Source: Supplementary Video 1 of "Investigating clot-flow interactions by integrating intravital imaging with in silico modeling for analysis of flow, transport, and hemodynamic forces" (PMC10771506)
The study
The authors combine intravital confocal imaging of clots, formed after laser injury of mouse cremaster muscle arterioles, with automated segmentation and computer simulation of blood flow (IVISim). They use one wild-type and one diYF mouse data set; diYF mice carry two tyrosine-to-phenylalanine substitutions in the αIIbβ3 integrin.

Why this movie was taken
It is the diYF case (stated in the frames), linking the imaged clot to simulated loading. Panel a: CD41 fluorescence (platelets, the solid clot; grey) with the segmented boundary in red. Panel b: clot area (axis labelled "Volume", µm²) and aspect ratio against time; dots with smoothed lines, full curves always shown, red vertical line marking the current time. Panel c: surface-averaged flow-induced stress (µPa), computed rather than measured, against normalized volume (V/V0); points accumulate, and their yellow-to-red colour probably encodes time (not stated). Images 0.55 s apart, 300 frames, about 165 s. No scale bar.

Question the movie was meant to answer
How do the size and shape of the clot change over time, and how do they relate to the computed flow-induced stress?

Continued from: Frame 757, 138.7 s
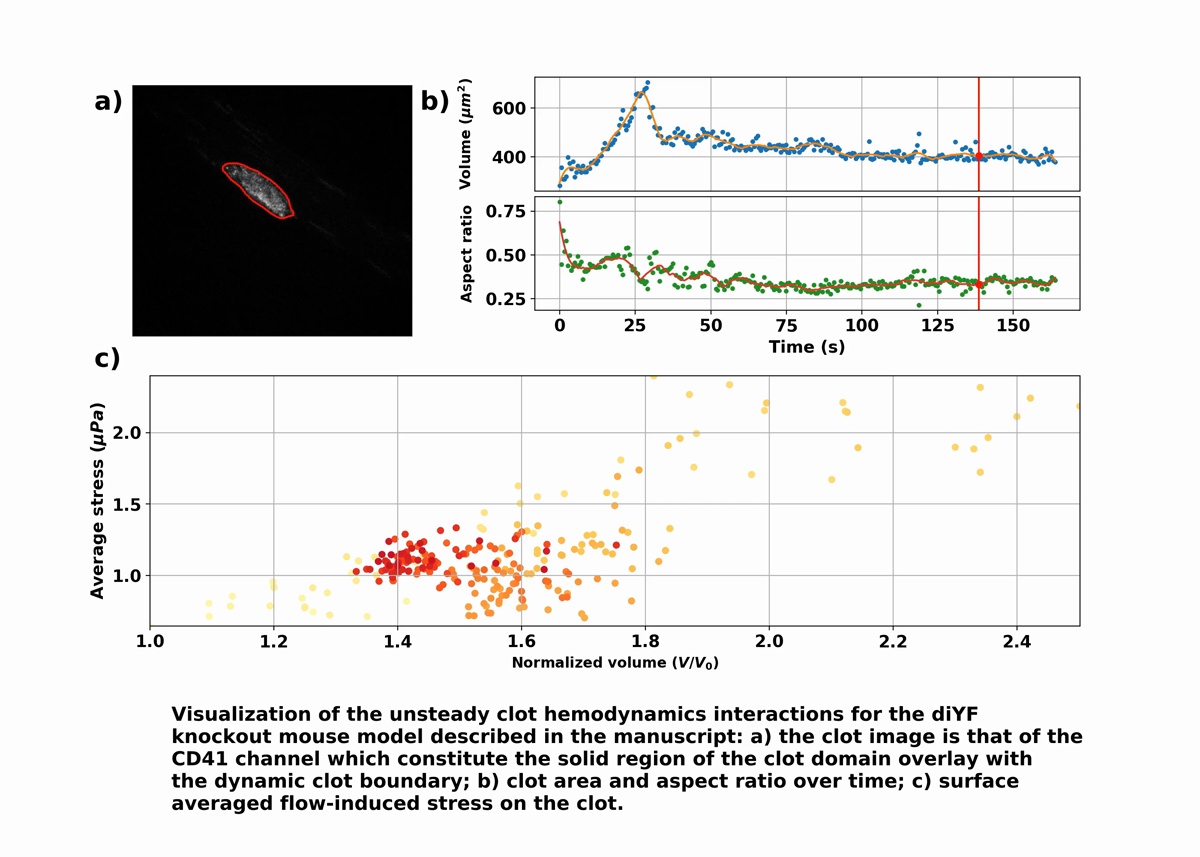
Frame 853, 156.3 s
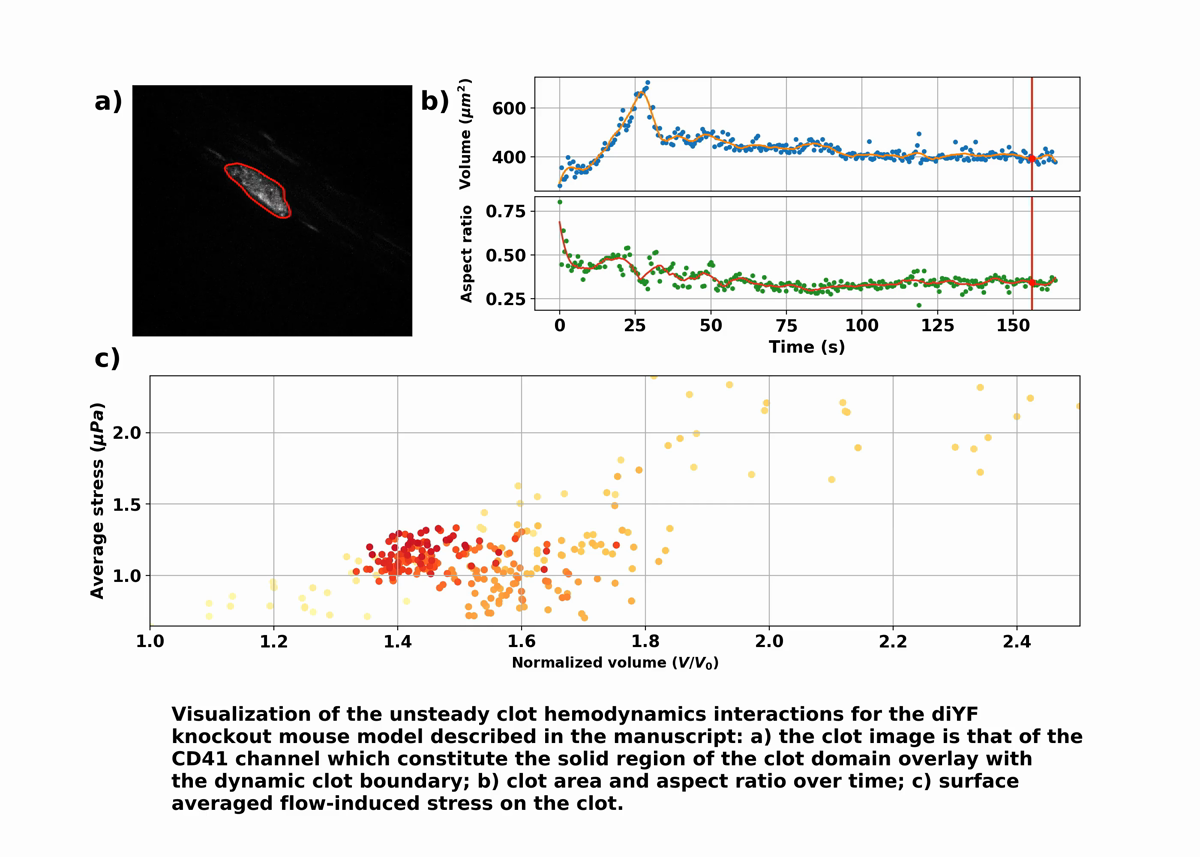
The plug's anchored core persists at about 390–410 µm², roughly 60% of its peak area, and no longer builds lasting mass although platelets still reach it. CD41 streaks aligned with the vessel pass close by at 147.5 and 156.3 s, so supply continues and capture or retention is probably what limits growth. A thin tip at the tapered end at 150.4 s is gone by 153.4 s, which suggests a brief attachment there or a passing platelet merged into the outline. The grainy body stays in place. Its small dip to about 390 µm² is within recent fluctuation and gives no clear sign of contraction.

Most new computed stresses lie at about 1.1–1.3 µPa near 1.36–1.5 V₀, slightly above the earlier cluster at the same size. With aspect ratio steady near 0.34–0.35, global shape does not obviously explain this rise. Local bulges, such as the flank shoulder at 144.6 s, or edge uncertainty may contribute, so aspect ratio alone is an incomplete guide to load.

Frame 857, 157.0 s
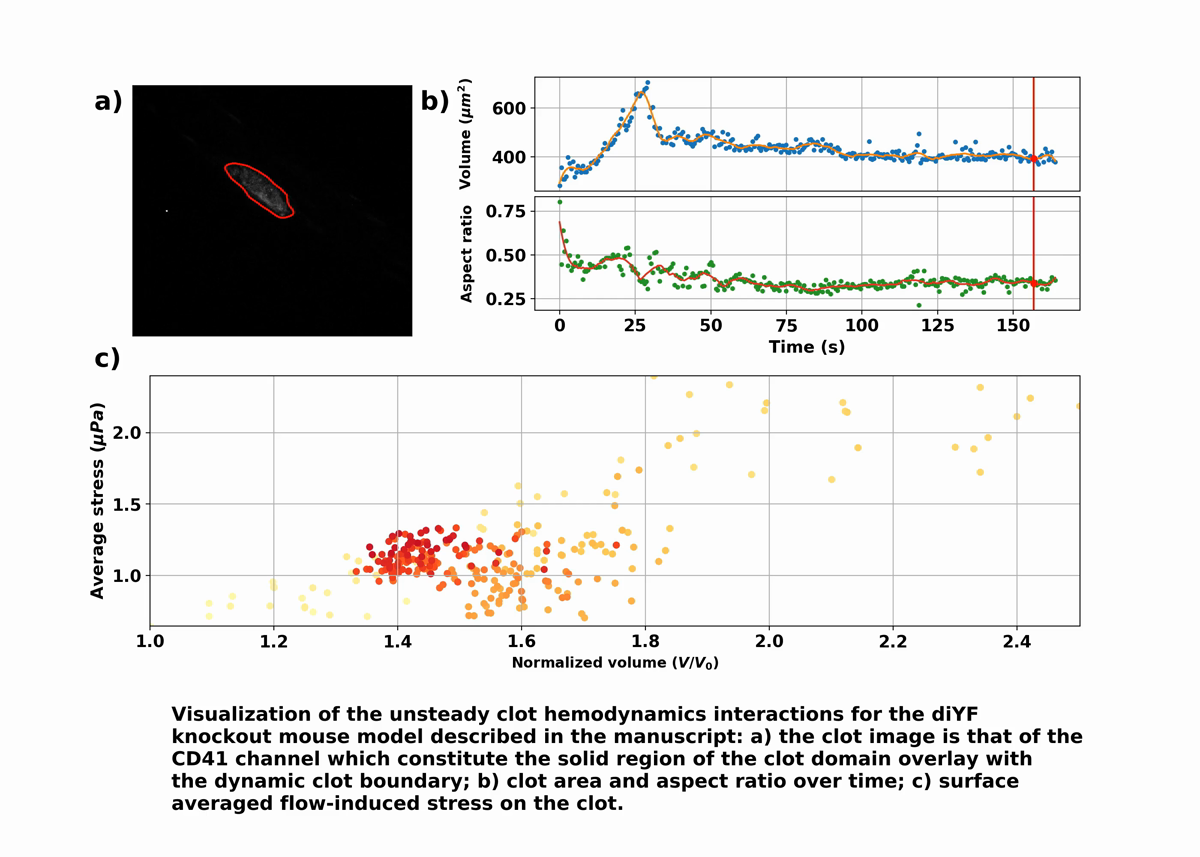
The plug did not measurably change over this 0.7 s: its anchored platelets keep the same slim body, with area near 395 µm² and aspect ratio near 0.34, and no distinct new stress value stands out from the existing cluster.

CD41 dims abruptly to about half across the plug, and the passing streaks and the background outside the vessel dim with it, just as an isolated bright speck appears away from the vessel. Platelets could not lose the αIIb label this fast while the outline stays in place, so the dimming is most likely the display rescaling to the speck, not shedding or a drop in platelet density. The near-invisible streaks therefore do not show that platelet supply has stopped.

Brightness is probably scaled image by image, so faint clumps and strands that faded and returned may have been affected. The early brightening of CD41 still stands as platelet accumulation, because the background outside the vessel was dimming while the plug brightened.

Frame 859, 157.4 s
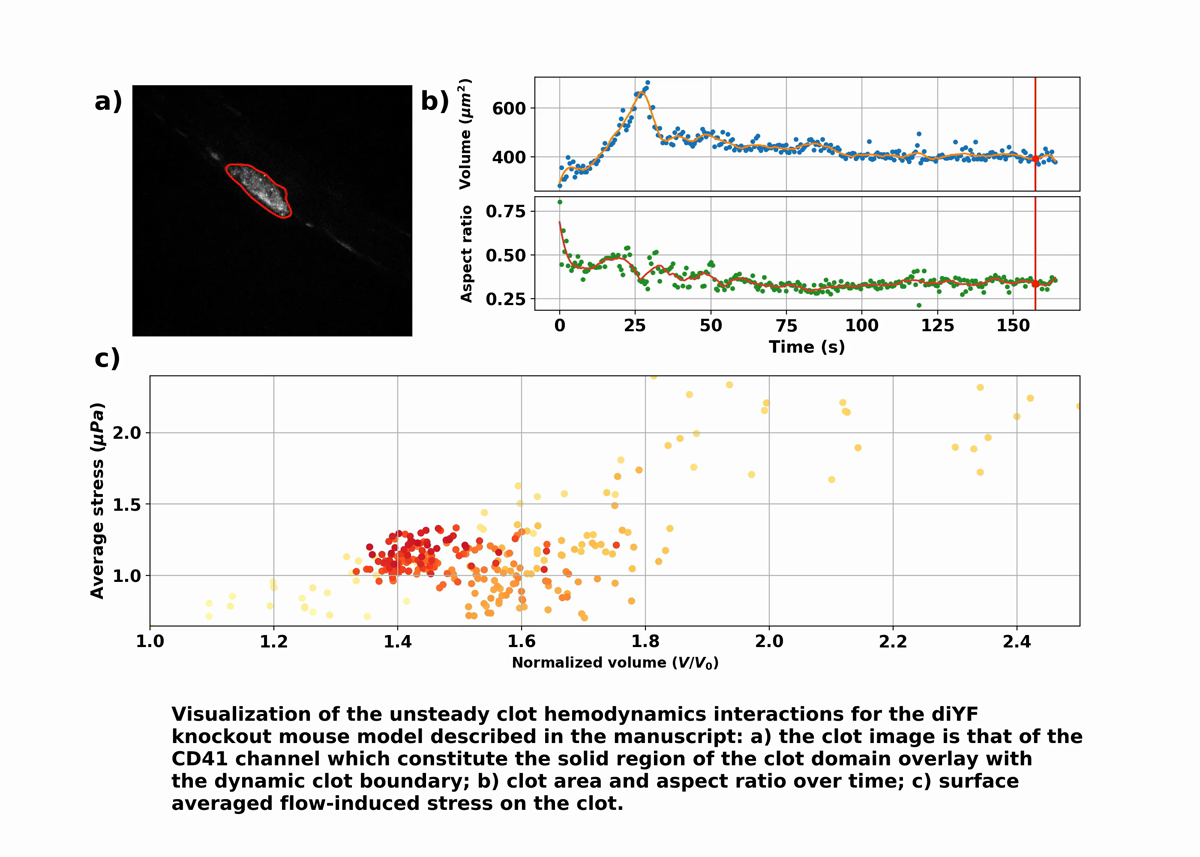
The plug is unchanged: its anchored core keeps the same position, size (about 390 µm²) and slim shape (aspect ratio near 0.34), and no new stress value stands out from the cluster. The slight indentation along one flank is no larger than the usual flicker of the outline.

CD41 is back to its former brightness across the plug just as the isolated speck disappears. Platelets could not lose and regain αIIb in under half a second, so this supports the display-rescaling explanation and rules against a real loss of platelet density at 157.0 s.

With the signal restored, CD41-positive material shows again beyond both ends of the plug, as a small clump past one end and a spot and streak past the other, all in line with the vessel. These are probably platelets passing or briefly held near the wall, so supply seems to continue while the plug gains no area, again pointing to weak capture or retention as the limit on growth.

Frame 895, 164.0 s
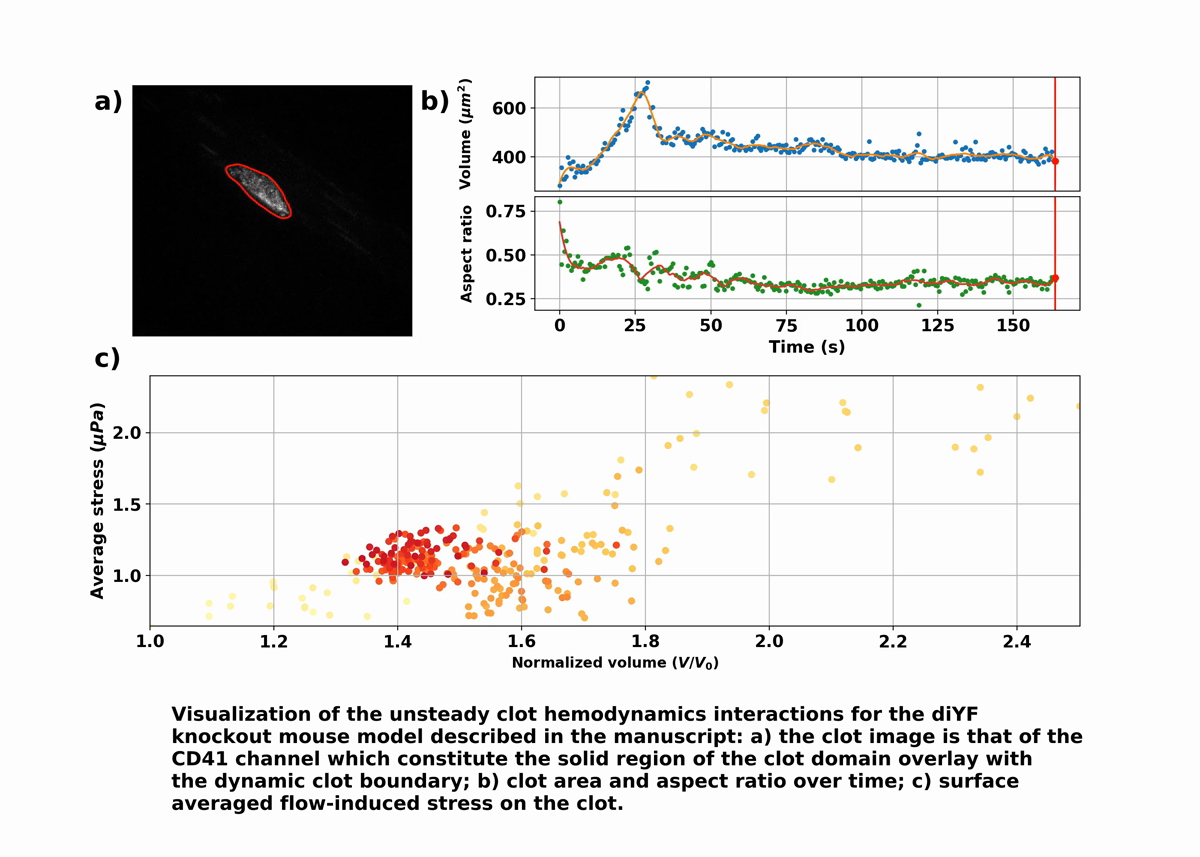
The plug ends the movie as a small, anchored core in near balance with the flow. The spot beyond its blunt end stays until about 159.2 s, where the earlier tethered clump sat, so that stretch of wall can still catch platelets briefly. A narrow tip at the same end appears at 159.6 s, shrinks to a nub and is gone by about 161.8 s, so weakly held platelets or a passing one added no lasting mass. Streaks along the vessel still change from moment to moment, so supply continues. Area finishes near 380 µm² and aspect ratio near 0.35–0.37, both within recent scatter, without clear late contraction.

New computed stresses are mostly 1.0–1.2 µPa. One of about 1.1 µPa at 1.31–1.32 V₀, the smallest late size, matches the growing plug's value at that size although the remnant is slimmer. Aspect ratio therefore does not explain load as well as I argued; height into the flow or local contour may matter.

Overall, rapid growth, abrupt loss and a surviving core fit weak diYF consolidation. The study's wild-type clot grew to nearly 1000 µm² without such a collapse, which agrees. One clot of each kind cannot establish the cause, and non-occlusive thrombi in general also grow, shrink and stabilise (PMC13004377).

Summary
Platelets adhere to the injured arteriole wall and bridge through αIIbβ3, while flow supplies more platelets and drags on those already held. Clot area rises from just under 300 to about 350 µm² within 4 s and pauses until about 10 s, as the clot stretches along the vessel and fills with CD41. It then grows quickly, probably helped by agonists the platelets release, peaking near 670 µm² around 27–28 s. A tail creeps out to nearly 20 µm at one end and is torn away at about 30 s, and area falls to about 465 µm² by 34 s, most likely because flow sheds weakly bonded platelets. An anchored body survives. It loses small pieces from its tapered end, shrinks slowly to about 410 µm² by 95 s, then stays near 380–415 µm² until 164 s. A clump tethered just beyond the blunt end holds its place from about 50 s and is lost at about 83 s. No clear whole-clot contraction is seen. Weak diYF outside-in signalling could explain loose attachment and poor retraction, and diYF thrombi are known to detach easily (PMC5576334), but CD41 shows neither signalling nor bond strength.

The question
Largely answered for this clot. Panel b clearly shows growth, abrupt loss and a slow decline. Aspect ratio falls from about 0.7 to 0.43, then varies between 0.36 and 0.48 until 34 s, before settling near 0.30–0.37 (0.0, 34.1, 69.3, 164.0 s). During growth, computed stress rises from 0.7–1.0 µPa to at least 2.4 µPa near 22.4 s, then scatters around 1.7–2.3 µPa although area keeps rising. Near 1.5 V₀ the growing clot bore 1.3–1.4 µPa and the remnant mostly 0.7–0.95 µPa around 60–69 s, so size alone does not set load. Shape contributes: a bulge into the lumen at 50–51 s raises stress to 1.7 µPa, whereas thin tails at 47.7 and 118.8 s add area but little stress. In the wild-type movie, computed stress likewise rises above 30 µPa and falls to about 7 µPa at similar size as the clot elongates. Aspect ratio alone is still an incomplete guide. Uncertain edges, one clot per genotype, a 2D area and axes that clip extreme points limit this.

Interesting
1. The extended ends disappear within about 6 s, yet the body survives for over two minutes. This could mean a firmly bonded core beneath a weak shell, as described after laser injury (PMC13004377). The wild-type clot here elongated without such a collapse, but growth, shrinkage and stabilisation are also usual for non-occlusive thrombi. Confidence: moderate for selective loss, low for a diYF cause. Test: image P-selectin and fibrin, track photo-labelled platelets, and compare several wild-type and diYF clots.

2. Material at the tapered end creeps outward at about 3–4 µm/s before it is lost (24–29 s and 55–58 s), far slower than passing platelets. The fringe may slide along the wall in the direction of flow before its bonds fail, making that end downstream. Confidence: moderate for the creep, low to moderate for flow direction. Test: record flow direction and track single labelled platelets in the tail.

3. CD41 streaks keep passing after about 95 s while the clot gains no lasting area, and contacts last about a second. Capture or retention, rather than supply, may limit growth, perhaps because surface agonists wane. Confidence: moderate that supply continues, low on mechanism. Test: measure single-platelet dwell times with a calcium reporter, with ADP or thrombin blocked.

4. From about 65 to 155 s the remnant gets smaller, yet computed stress rises from mostly 0.7–0.95 to 1.1–1.3 µPa, easing to 1.0–1.2 µPa at the end. Losing sparse, sheltered fringe could raise the surface average, or the body may project differently into flow. Confidence: moderate for the trend, low for the cause. Test: rerun the simulations with edges perturbed and fringe removed, using 3D clot shape and measured flow.

